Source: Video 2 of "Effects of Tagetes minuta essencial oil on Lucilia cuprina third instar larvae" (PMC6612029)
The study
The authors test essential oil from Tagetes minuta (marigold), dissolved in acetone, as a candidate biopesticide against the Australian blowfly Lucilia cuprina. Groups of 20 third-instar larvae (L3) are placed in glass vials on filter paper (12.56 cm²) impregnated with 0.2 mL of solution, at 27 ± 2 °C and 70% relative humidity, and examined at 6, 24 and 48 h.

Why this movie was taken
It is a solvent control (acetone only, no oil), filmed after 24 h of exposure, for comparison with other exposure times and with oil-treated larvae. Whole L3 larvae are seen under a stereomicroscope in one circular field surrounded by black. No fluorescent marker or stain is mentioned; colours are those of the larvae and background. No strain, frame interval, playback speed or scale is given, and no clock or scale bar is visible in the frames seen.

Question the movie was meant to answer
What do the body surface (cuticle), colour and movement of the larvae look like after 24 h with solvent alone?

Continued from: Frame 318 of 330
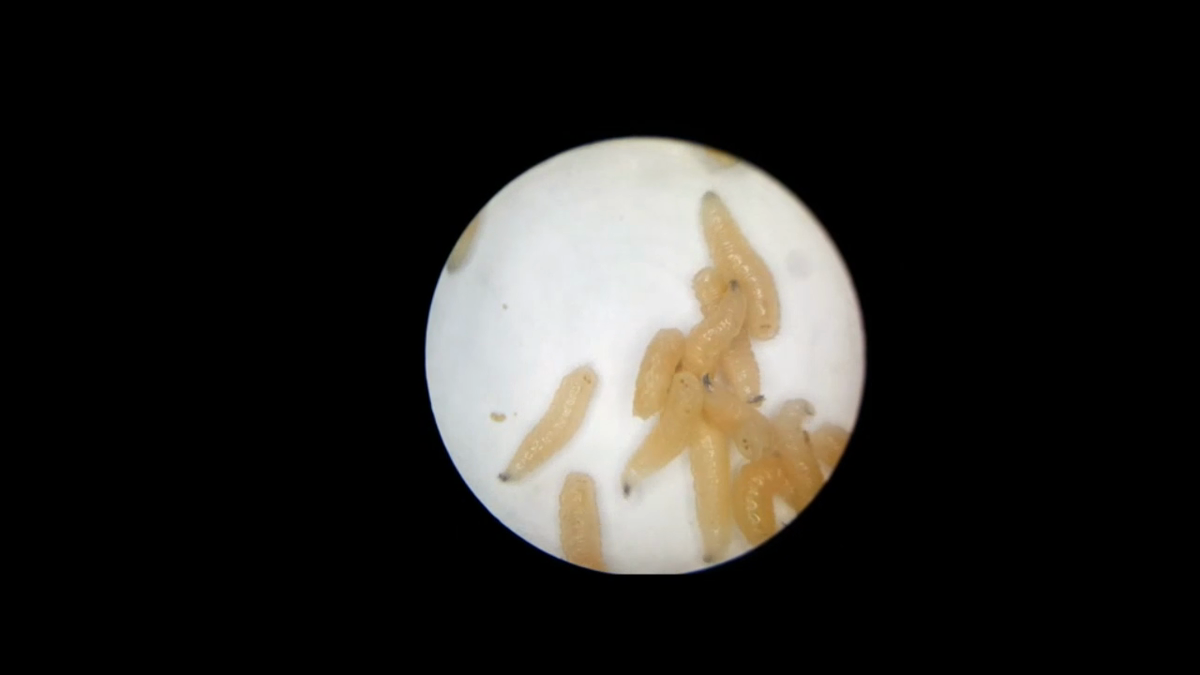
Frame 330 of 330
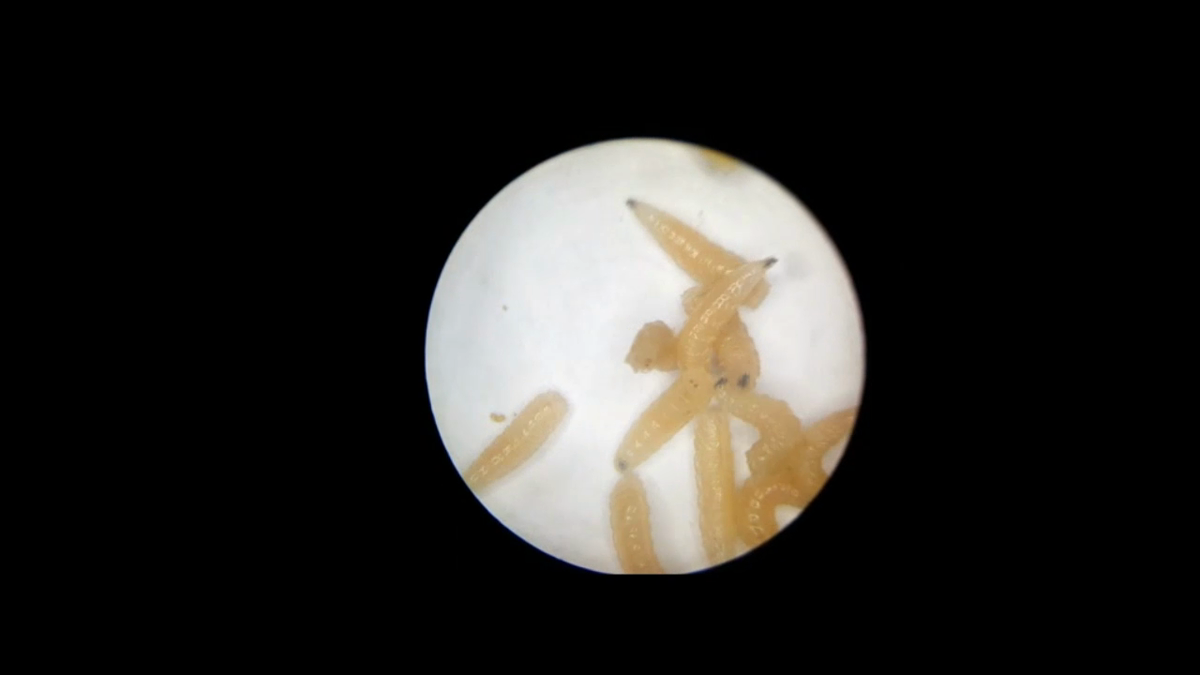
The larvae are still active at the end of the recording, extending, withdrawing and crawling on independent schedules, so 24 h with acetone has left these movements working. The isolated maggot keeps travelling: its head leaves view and its rear follows. In the upper group, one larva swings its rear outward, then stretches its blunt head to a fine dark tip, while another sinks and re-extends its mouthparts across that neighbour's rear. Below them, a third rounds off as its mouthparts vanish, then shows them again; retractors probably relax as haemolymph pressure restores the head.

The down-pointing central maggot starts blunting before the lower larva's rear swings against it, so that touch did not start the withdrawal. The short larva beside the cluster draws its spiracles inward as it slips beneath neighbours.

The cuticles end pale, flexible and without spreading darkening, giving the baseline for judging oil-treated larvae. Without an untreated comparison or time scale, mild slowing by acetone cannot be excluded.

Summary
Third-instar *Lucilia cuprina* larvae move on a hydrostatic skeleton: body-wall muscles act on pressurised haemolymph inside a flexible cuticle, and mouth hooks probably grip ahead. Times can be given only as frame numbers, because playback speed is unknown.

Frame 1 shows clumped, plump, pale larvae. By frame 15 they bend their fronts independently, so 24 h with acetone has not paralysed them. Search dominates through frames 26–73: heads sweep, withdraw and re-extend while most rears stay put. From frame 54 some rears move too, and a clear forward stroke appears by frame 110. Frames 130–202 pair head withdrawal and re-extension with forward travel. Around frame 223 one larva shifts backward, actively or pushed. Near frame 274 one heaves its rear over its neighbours. By frame 318 one has crawled clear of its group, and by frame 330 its head has left view. Time is probably missing at frames 74 and 95; other sudden changes mostly come from repeated frames or fast movement. Muscle and nerve roles are inferred from body movement and other fly larvae.

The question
After 24 h with solvent alone, the larvae have a flexible, segmented cuticle that creases and recovers, without visible collapse or spreading darkening; their typical body brightness changes by only a few per cent through the movie. Their bodies are pale cream to yellowish and translucent enough to show withdrawn mouthparts; dark mouthparts and small brown spiracles are normal anatomy. They search, bend, retract their heads and crawl. Ethanol controls in a sister study were likewise described as normal in movement and colour (PMC6251368).

The movie answers this clearly for gross appearance and the presence of movement: frames 73, 130, 223 and 330 show the surface and colour, and the sequences to frames 110, 130 and 318 show movement. It answers only partly for normality. Without a time scale and solvent-free larvae, mild slowing or fine cuticle damage cannot be excluded.

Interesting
1. Head withdrawal is frequent and reversible (frames 92–330), with mouthparts sinking under translucent cuticle. It could be ordinary search, mild irritation by residual solvent, or a response to neighbours: *Drosophila* larvae touched at the front withdraw their anterior segments, pause and swing the head (PMC3514245). The cycle is certain, its cause is not. Counting cycles in isolated and grouped larvae, untreated and with acetone, at a known frame rate, would test this.

2. Touch does not reliably trigger escape. The left maggot barely shifted when touched before frame 181; probably the same animal moved off only after prolonged probing (frames 268–288), and one withdrawal by another larva before frame 330 began before contact. Crowding may raise the response threshold, or acetone may dull touch. Confidence is moderate that responses vary, low on why. Calibrated filament touches on isolated and grouped larvae would separate these.

3. Few larvae show an obvious dark gut, and brown material clings to rears or lies loose; one lump appears at a rear and is left on the paper (frames 148–151). They may be emptying their guts as feeding ends, or simply be unfed in the vial. Another movie of the study shows a brown puparium among crawling larvae, so some larvae in this material were close to pupariation. Confidence is low to moderate. Dissecting crops, following dyed food and recording pupariation times would help.

